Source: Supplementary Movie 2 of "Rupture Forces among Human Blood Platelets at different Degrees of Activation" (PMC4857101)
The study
The authors measure forces between single human blood platelets by atomic force microscopy. To choose surfaces for this, they compare how platelets respond to glass coated with different materials: two kinds of collagen, fibronectin and poly-L-lysine.

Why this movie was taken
It is one of four calcium movies, one per coating. Here the glass-bottom dish was coated with Horm collagen (equine collagen type I, 50 µg/ml). Washed platelets from healthy donors were loaded with the calcium indicator Fluo-4 AM (brighter when calcium rises), and a drop of the suspension was pipetted onto the coating at room temperature. Single panel, confocal microscope. The colour bar runs from low (dark blue, purple) to high (yellow, white), presumably Fluo-4 signal; the grey background is presumably transmitted light. The methods give one image every 6 s for 15 min; the printed clock (min:s) runs from 0:00 to 15:00. Scale bar 10 µm.

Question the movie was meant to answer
What do calcium signal and platelet shape do over 15 min on this coating?

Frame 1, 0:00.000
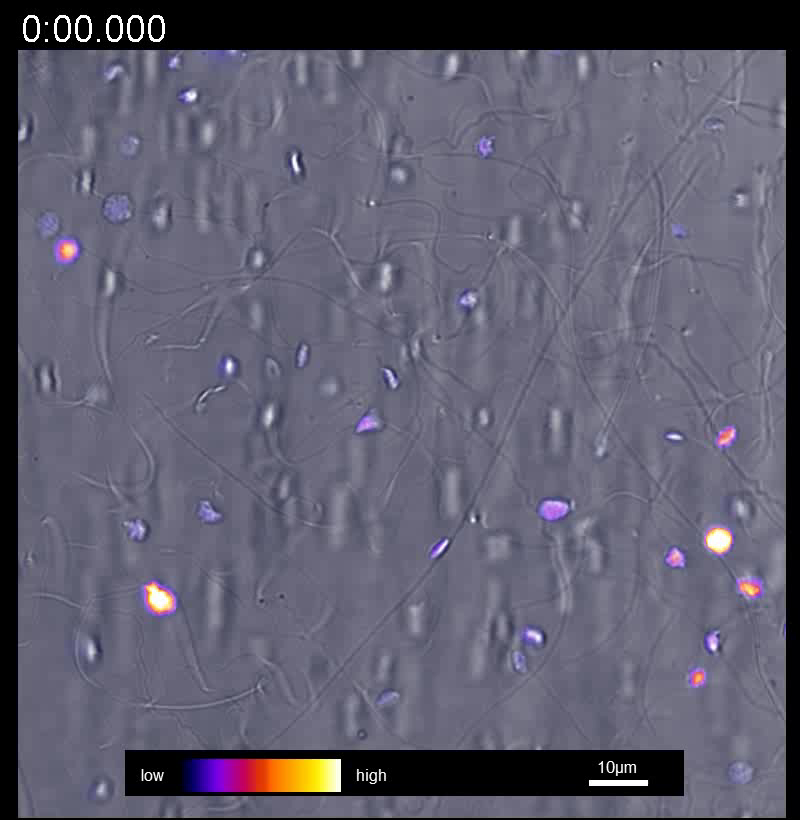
Human platelets, small anucleate cell fragments, are meeting fibrillar collagen, the matrix exposed when a vessel wall is torn. The Horm preparation has laid down a loose mesh of thin, curved fibres and a few thick, straight ones. From other work, platelets grip collagen through integrin α2β1, while fibres cluster GPVI. GPVI signals through Syk and PLCγ2 to make IP3, which releases calcium from the dense tubular system and then opens Orai1 entry channels. Calcium helps drive actomyosin shape change, granule secretion and integrin activation; very high, sustained calcium can make platelets balloon and become procoagulant. The movie asks how these steps unfold over 15 min, cell by cell.

At clock zero the population is already mixed. Many platelets are still suspended, appearing blurred or smeared, probably because they drift during the scan. Most in-focus cells have low Fluo-4 signal. Some remain slender, probably discs seen edge-on, including one aligned along a thick fibre; a few are angular or spiky, so shape change has begun. Two cells are near the top of the scale and several are intermediate, suggesting early collagen signalling or activation during preparation. Because Fluo-4 is a single-wavelength dye, uneven loading or cell thickness could contribute, so changes within each cell will be more telling.

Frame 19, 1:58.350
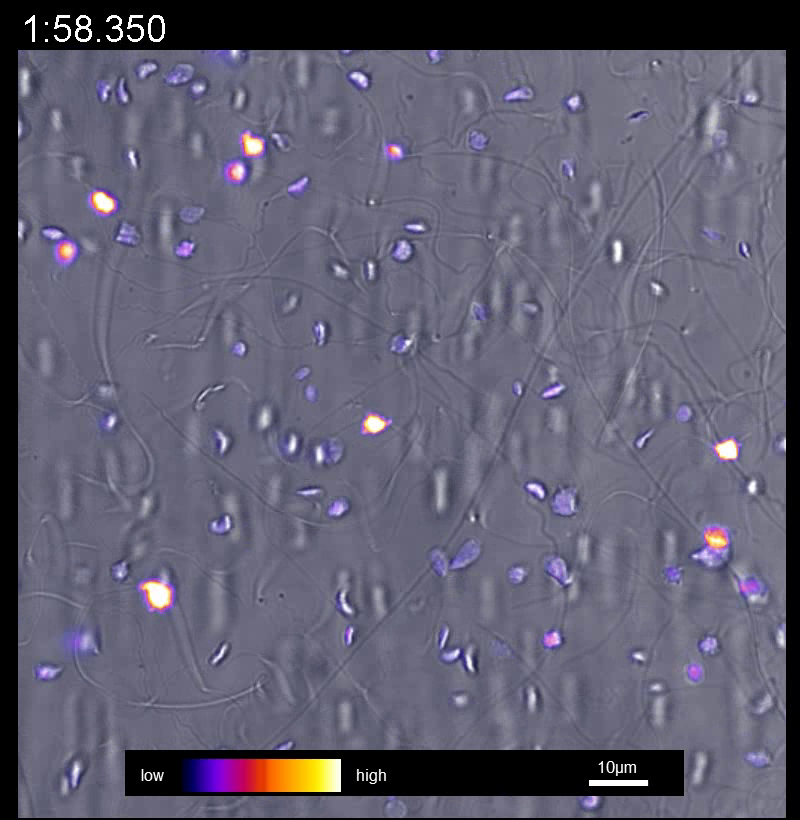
Individual platelets are now switching on calcium abruptly, each after its own delay. The angular platelet near the centre holds a low Fluo-4 signal for over a minute, rises between 1:19 and 1:38, then reaches the top of the scale with a spikier outline. A broad, round platelet at upper left follows a similar course and becomes more compact. Such delayed, steep rises suggest a threshold: GPVI signalling probably builds until store release and calcium entry reinforce each other, with calcium then promoting actomyosin contraction. Uneven dye loading cannot explain these within-cell jumps.

Calcium can also fall. Several initially bright platelets at lower right dim, probably as pumps clear calcium, while one above them dips and then flares again. Another, at lower left, stays saturated throughout.

Settling brings many more platelets into focus, yet most remain low, so contact alone is not enough. Two neighbours brighten close together; released ADP or thromboxane could contribute, but no wave spreads through the population.

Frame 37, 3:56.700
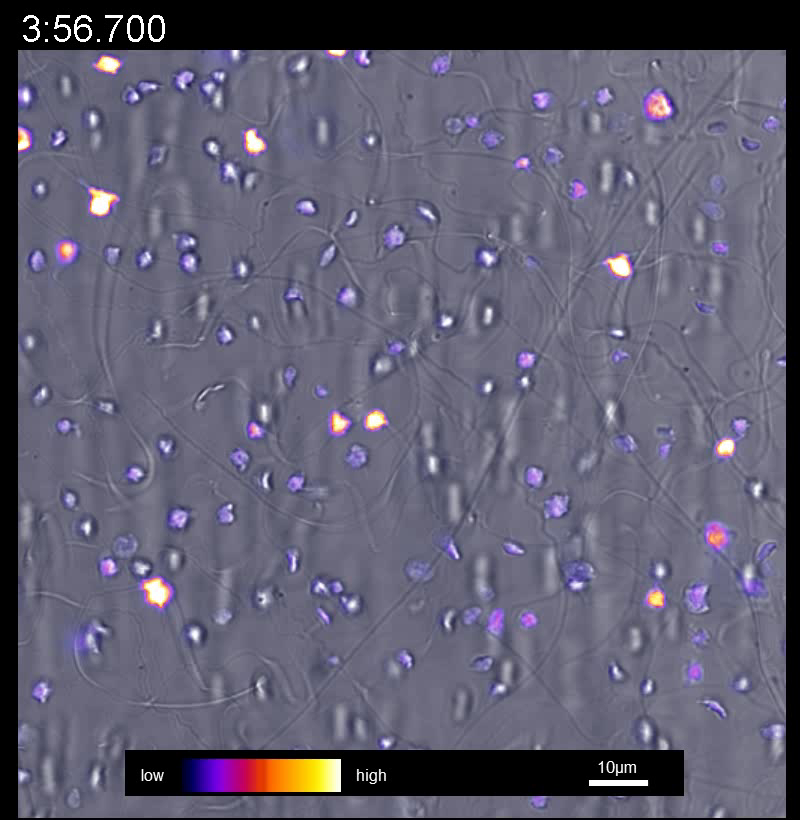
Platelets keep joining the high-calcium group one at a time, and most already in it stay there. Among the crossed fibres at upper right, a platelet goes from low to high within one 6.6 s step by 2:57, saturates by 3:17, then becomes angular. A small spiky platelet settles about 7 µm from the central bright cell by 3:17, still has low signal at 3:30, and saturates by 3:36. It therefore did not arrive with high calcium; roughly 20 s on the surface came first. GPVI signalling could account for that delay, perhaps shortened by ADP or thromboxane from its neighbour, though nearby platelets remain low.

Not every rise holds. A loose, drifting platelet below them flares at 2:31 and has subsided by about 2:50, probably a store release that pumps cleared. Sustained signal elsewhere suggests calcium entry outpacing the pumps. Those high cells mostly hold position while many low ones shift, linking lasting calcium to firm adhesion without showing which comes first. The upper-left platelet extends pointed processes, so high calcium has not ended its shape change.

Several low-signal platelets are also spiky. Shape change therefore needs no large calcium rise, probably because Rho-kinase can drive contraction too.

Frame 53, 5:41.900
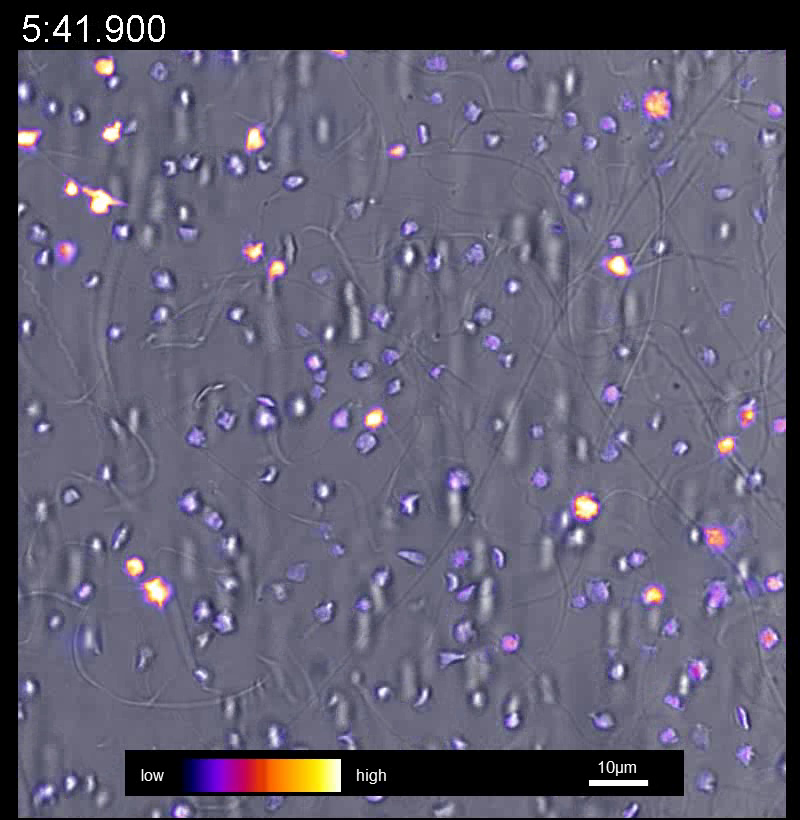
High-calcium platelets are increasing, and several low ones switch on beside cells already active. One lands next to the spiky upper-left platelet at about 4:03, stays low for four images and saturates by 4:29. Another brightens beside a saturated cell at far right by 4:49, and two neighbours left of centre brighten together by 5:09. ADP or thromboxane could help, but contact with an active cell is not enough: the platelet against the long-saturated lower-left cell sits there with low signal from at least 4:42 to 5:22 before rising at 5:28. Its own collagen signalling may have set the timing.

The response remains reversible in some cells. One of the central pair falls from saturated to low by about 4:23 while its partner stays high. A broad, drifting platelet at lower right peaks at an intermediate level around 4:49–5:02, then subsides and becomes spiky, probably because pumps overtook release and entry. Nearer the centre, a spiky low-signal platelet saturates by 5:28, dips at 5:35 and recovers by 5:41. Its shape change preceded its calcium surge, and the dip suggests store release giving way to entry.

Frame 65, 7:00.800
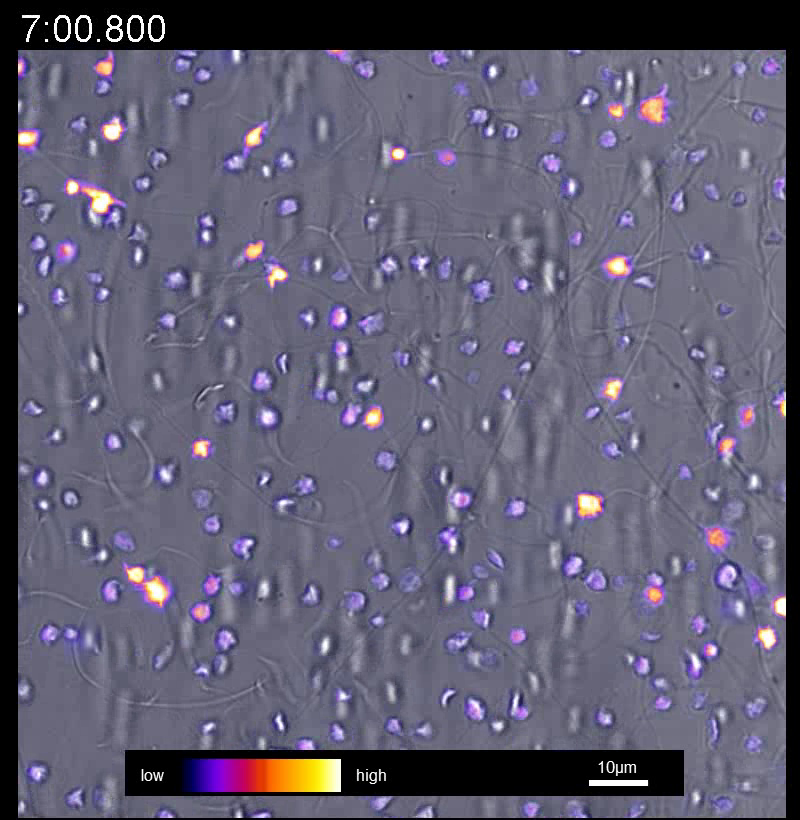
Platelets are still crossing into high calcium one by one, but how long they stay there varies widely. Left of centre, a low-signal platelet saturates between 6:34 and 6:47. Another beside a thick fibre at right rises by about 5:55, stays high and becomes angular. By contrast, the low neighbour of the long-bright central platelet flares at 6:21 and has largely subsided by 6:47. It probably released stored calcium without enough entry to hold the level, and ADP or thromboxane from its partner may have triggered it. A platelet at lower right dims more slowly, perhaps through pumping, though dye leak or bleaching is possible.

High-calcium platelets also keep remodelling. The broad one at upper right acquires pointed corners, the spiky one right of centre becomes blockier, and the upper-left group stretches. This probably reflects actomyosin pulling against collagen anchors alongside actin-driven extension. No obvious ballooning appears, so sustained calcium has not visibly carried these cells into a procoagulant shape.

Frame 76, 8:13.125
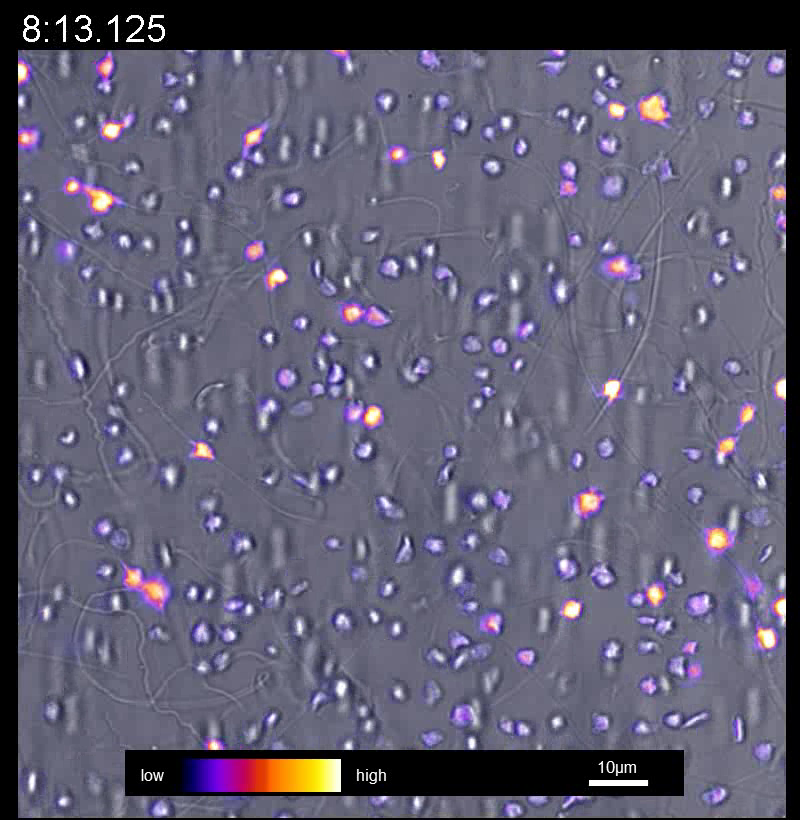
Calcium in the adherent platelets is now clearly repetitive as well as sustained. The central bright cell's partner flares again by 7:13 and sinks by 7:40, probably through repeated store release checked by pumping. Farther down, a platelet peaks at 7:40 and falls to intermediate within 20 s. Others switch on abruptly, including one above the central pair by 7:59, whose touching neighbour brightens by 8:13 as it starts to dim; released ADP or thromboxane may link them.

Some changes are probably not calcium. Between 7:46 and 7:53, two intermediate platelets at lower right brighten, while the long-saturated lower-left cell and the one among the upper-right fibres dim, all in a single image as different fibres come into view. A shift of the focal plane explains these simultaneous, opposite steps better than four separate calcium events.

Near the top centre, a brightening platelet narrows and ends over 1 µm closer to its partner. The thin, straight strand between them was already there at 0:00, before either cell arrived, so it is probably a collagen fibre. The platelet may be contracting along it or pulling on it.

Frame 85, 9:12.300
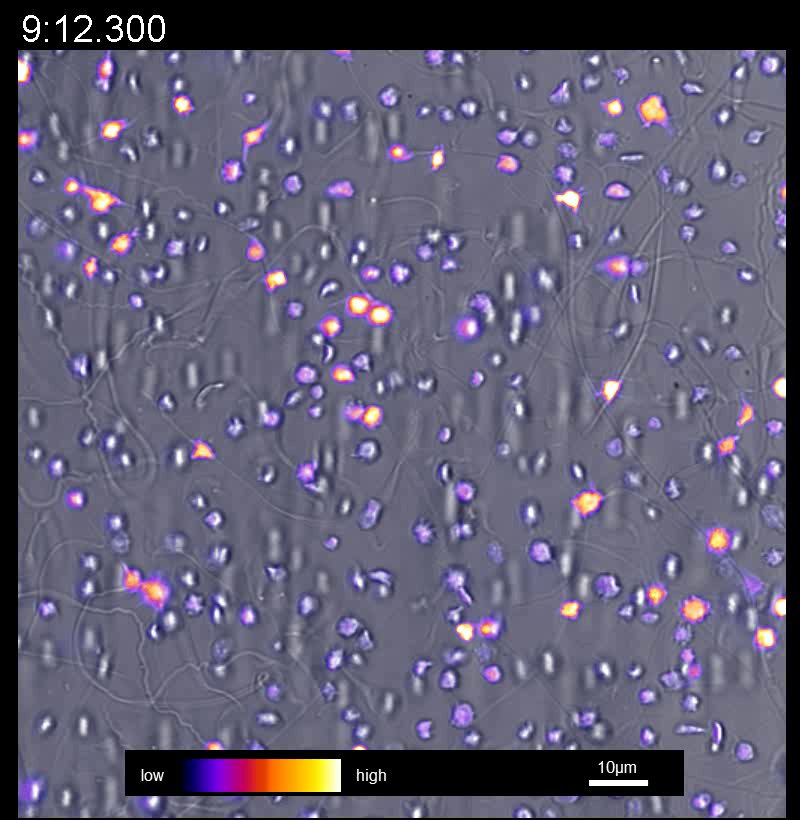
More platelets are crossing the calcium threshold, but the signal lasts very differently from cell to cell. A broad platelet at lower right jumps from low to saturated between 8:32 and 8:46, then stays high, suggesting continued entry. One left of centre flares at 8:59 and has largely fallen by 9:12, more like a brief store release cleared by pumps. Just below centre, a new platelet stays bright from 8:19, while its neighbour fades by 8:59 and flares again, so even adjacent cells run their own calcium cycles.

The touching pair above centre is now saturated together, weakening my suggestion of a hand-off in which one dims as the other rises. Two more platelets nearby brighten between 8:59 and 9:12, consistent with local ADP or thromboxane, yet low cells lie among them; differing sensitivity or collagen contact probably matters too.

Near the upper-right fibres, a platelet saturates by 8:59 and shows pointed ends by 9:12, again pairing high calcium with cytoskeletal remodelling rather than obvious ballooning.

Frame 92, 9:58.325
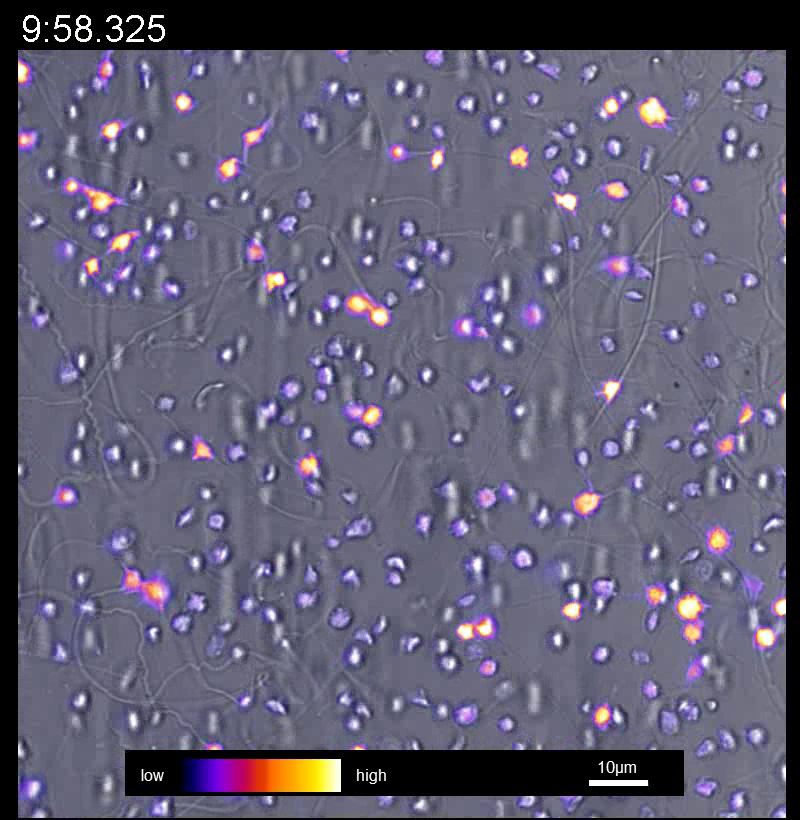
The platelets now show that a calcium rise need not commit a cell to sustained signalling, and that one cell may need several tries. The two beside the bright pair above centre, which brightened by 9:12, fade by about 9:38 while the pair stays saturated. If ADP or thromboxane triggered them, the stimulus probably gave store release without the entry needed to hold calcium high. Left of centre, the anchored platelet that flared at 8:59 flickers again at 9:18, is low from 9:25 to 9:45, then surges by 9:51 and is still bright at 9:58. Three rises in under a minute suggest repeated store release and clearance before entry wins; early oscillation giving way to sustained calcium as efflux is overcome is described for platelets in other work (PMC8910683).

Other platelets hold their gains. One near the top centre shifts slightly by 9:18, then stays put as it saturates and becomes spiky, hinting that calcium can begin rising before firm arrest. At lower right, a platelet lights up beside a saturated one by 9:51.

The bright pair now appears joined by a broader bridge, the left cell stretching toward its partner, probably through spreading and contraction at their contact.

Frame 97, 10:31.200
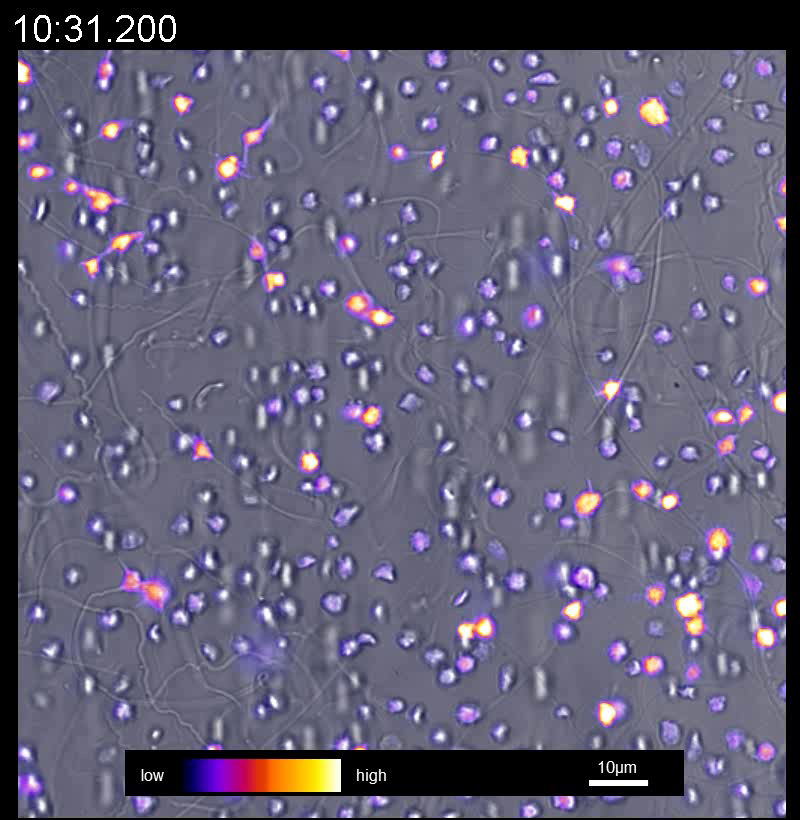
Adherent platelets are still being recruited, and the rise can be very fast once it starts. To the right of a saturated spiky platelet at lower right, two separate low-signal platelets appear saturated together at 10:31. Near-synchrony suggests a shared burst of ADP or thromboxane, though cells farther off stay low. The focus is also reset at this step; most other cells barely change, so it may exaggerate the jump but is unlikely to create it.

Below them, one platelet flares at 10:24 and is fading by 10:31, just as a neighbour about 7 µm away rises. This could be a short-range relay, but chance timing is possible. At far right, a platelet that brightens from 10:04 stays high and elongates, probably through contraction against its anchors.

Near the upper-right fibres, a high platelet fades steadily from about 9:51, is low by 10:31 and shifts about 2 µm, perhaps because adhesion loosens as calcium falls.

A wide, faint Fluo-4 haze just becomes visible at lower left at 10:31. It may be an out-of-focus high-calcium platelet; ballooning or dye leakage remains unproven.

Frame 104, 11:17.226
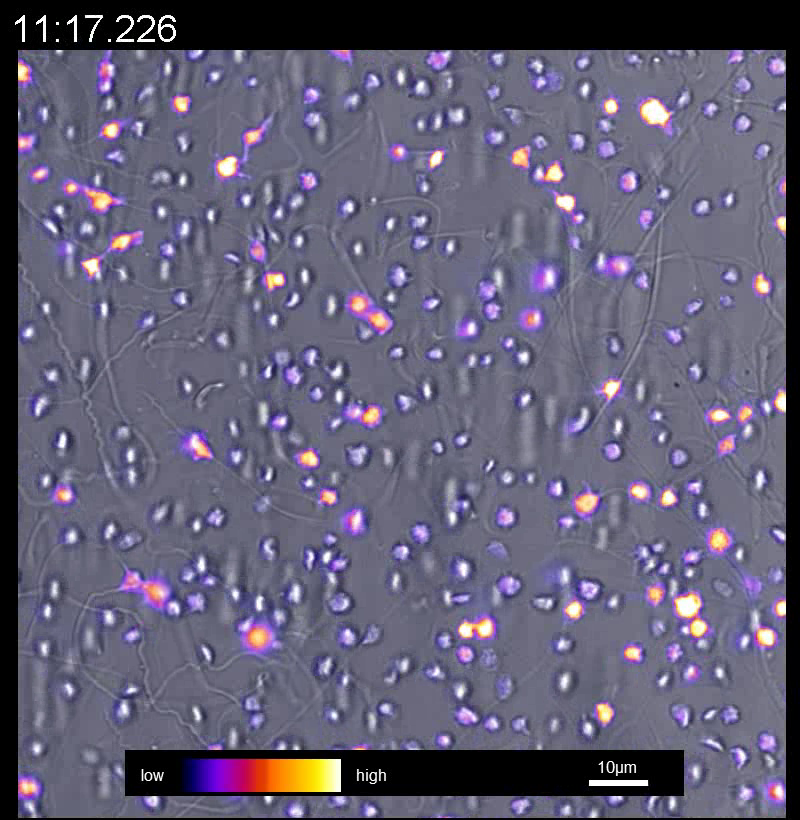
Calcium can rise strongly before a platelet is firmly anchored. The faint haze at lower left brightens at 10:37–10:44, spreads and weakens by 10:57 as it drifts, then gathers from 11:04 into a bright, compact, rounded body by 11:17. Waxing, waning and moving as one object favours a loose high-calcium platelet bobbing and settling into focus over dye leaking from a lysed cell. Its calcium may have risen further on the way, but focus alone would also brighten it. It looks smooth and large, though blur inflates its size, so ballooning stays possible but unproven.

Fast, near-synchronous recruitment continues. Beside the saturated platelet left of centre, two low platelets in a row rise together between 11:04 and 11:10. The nearer stays high, while the farther has partly fallen by 11:17, fitting a shared pulse of ADP or thromboxane sustained differently in each cell. Farther right, an angular platelet flares alone at 10:37 and is low by 10:57, probably a store release that pumps cleared.

The lower-right pair that flared together remains high, so near-synchronous triggering can end in sustained entry. Near the top right, a platelet between two bright ones also saturates, adding to local clustering.

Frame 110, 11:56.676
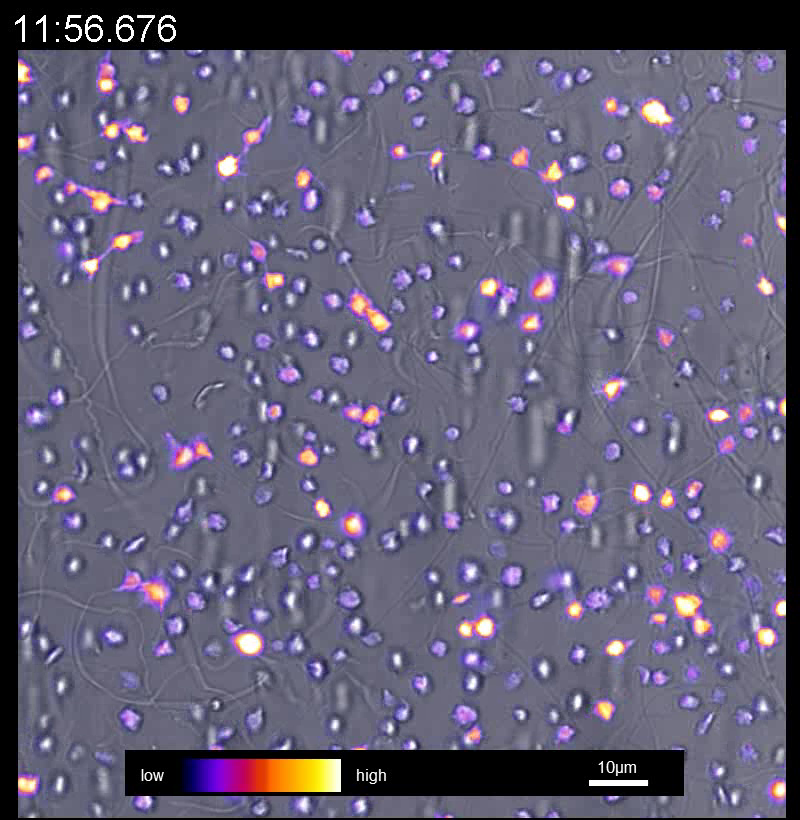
Adherent platelets continue to cross into high calcium, and a partial fall does not end a response. Near the centre, the two platelets that fired together at 11:10 climb again: the farther, broad one, which had partly fallen, is high by 11:30, and the nearer, small one goes from high to saturated by 11:36, becoming more compact and shifting about 2 µm. Renewed store release followed by entry would fit. One platelet above and right of centre jumps from low to saturated by 11:30, while another lights up beside a bright cell at upper left at the same step. Shared ADP or thromboxane, or a common collagen contact, could explain this, since many low cells remain nearby.

The rounded lower-left platelet dims into haze at 11:43, then appears compact and saturated at 11:50. Other cells sharpen at that step, so refocusing probably explains much of its jump. It now resembles other bright platelets, making ballooning less likely. The left-of-centre neighbour that flares at the same step may also partly reflect focus.

At lower right, a saturated platelet moves about 3 µm, probably pulled by contraction or incompletely anchored. High calcium therefore does not guarantee firm arrest. Several nearby platelets dim, as pumps probably regain ground.

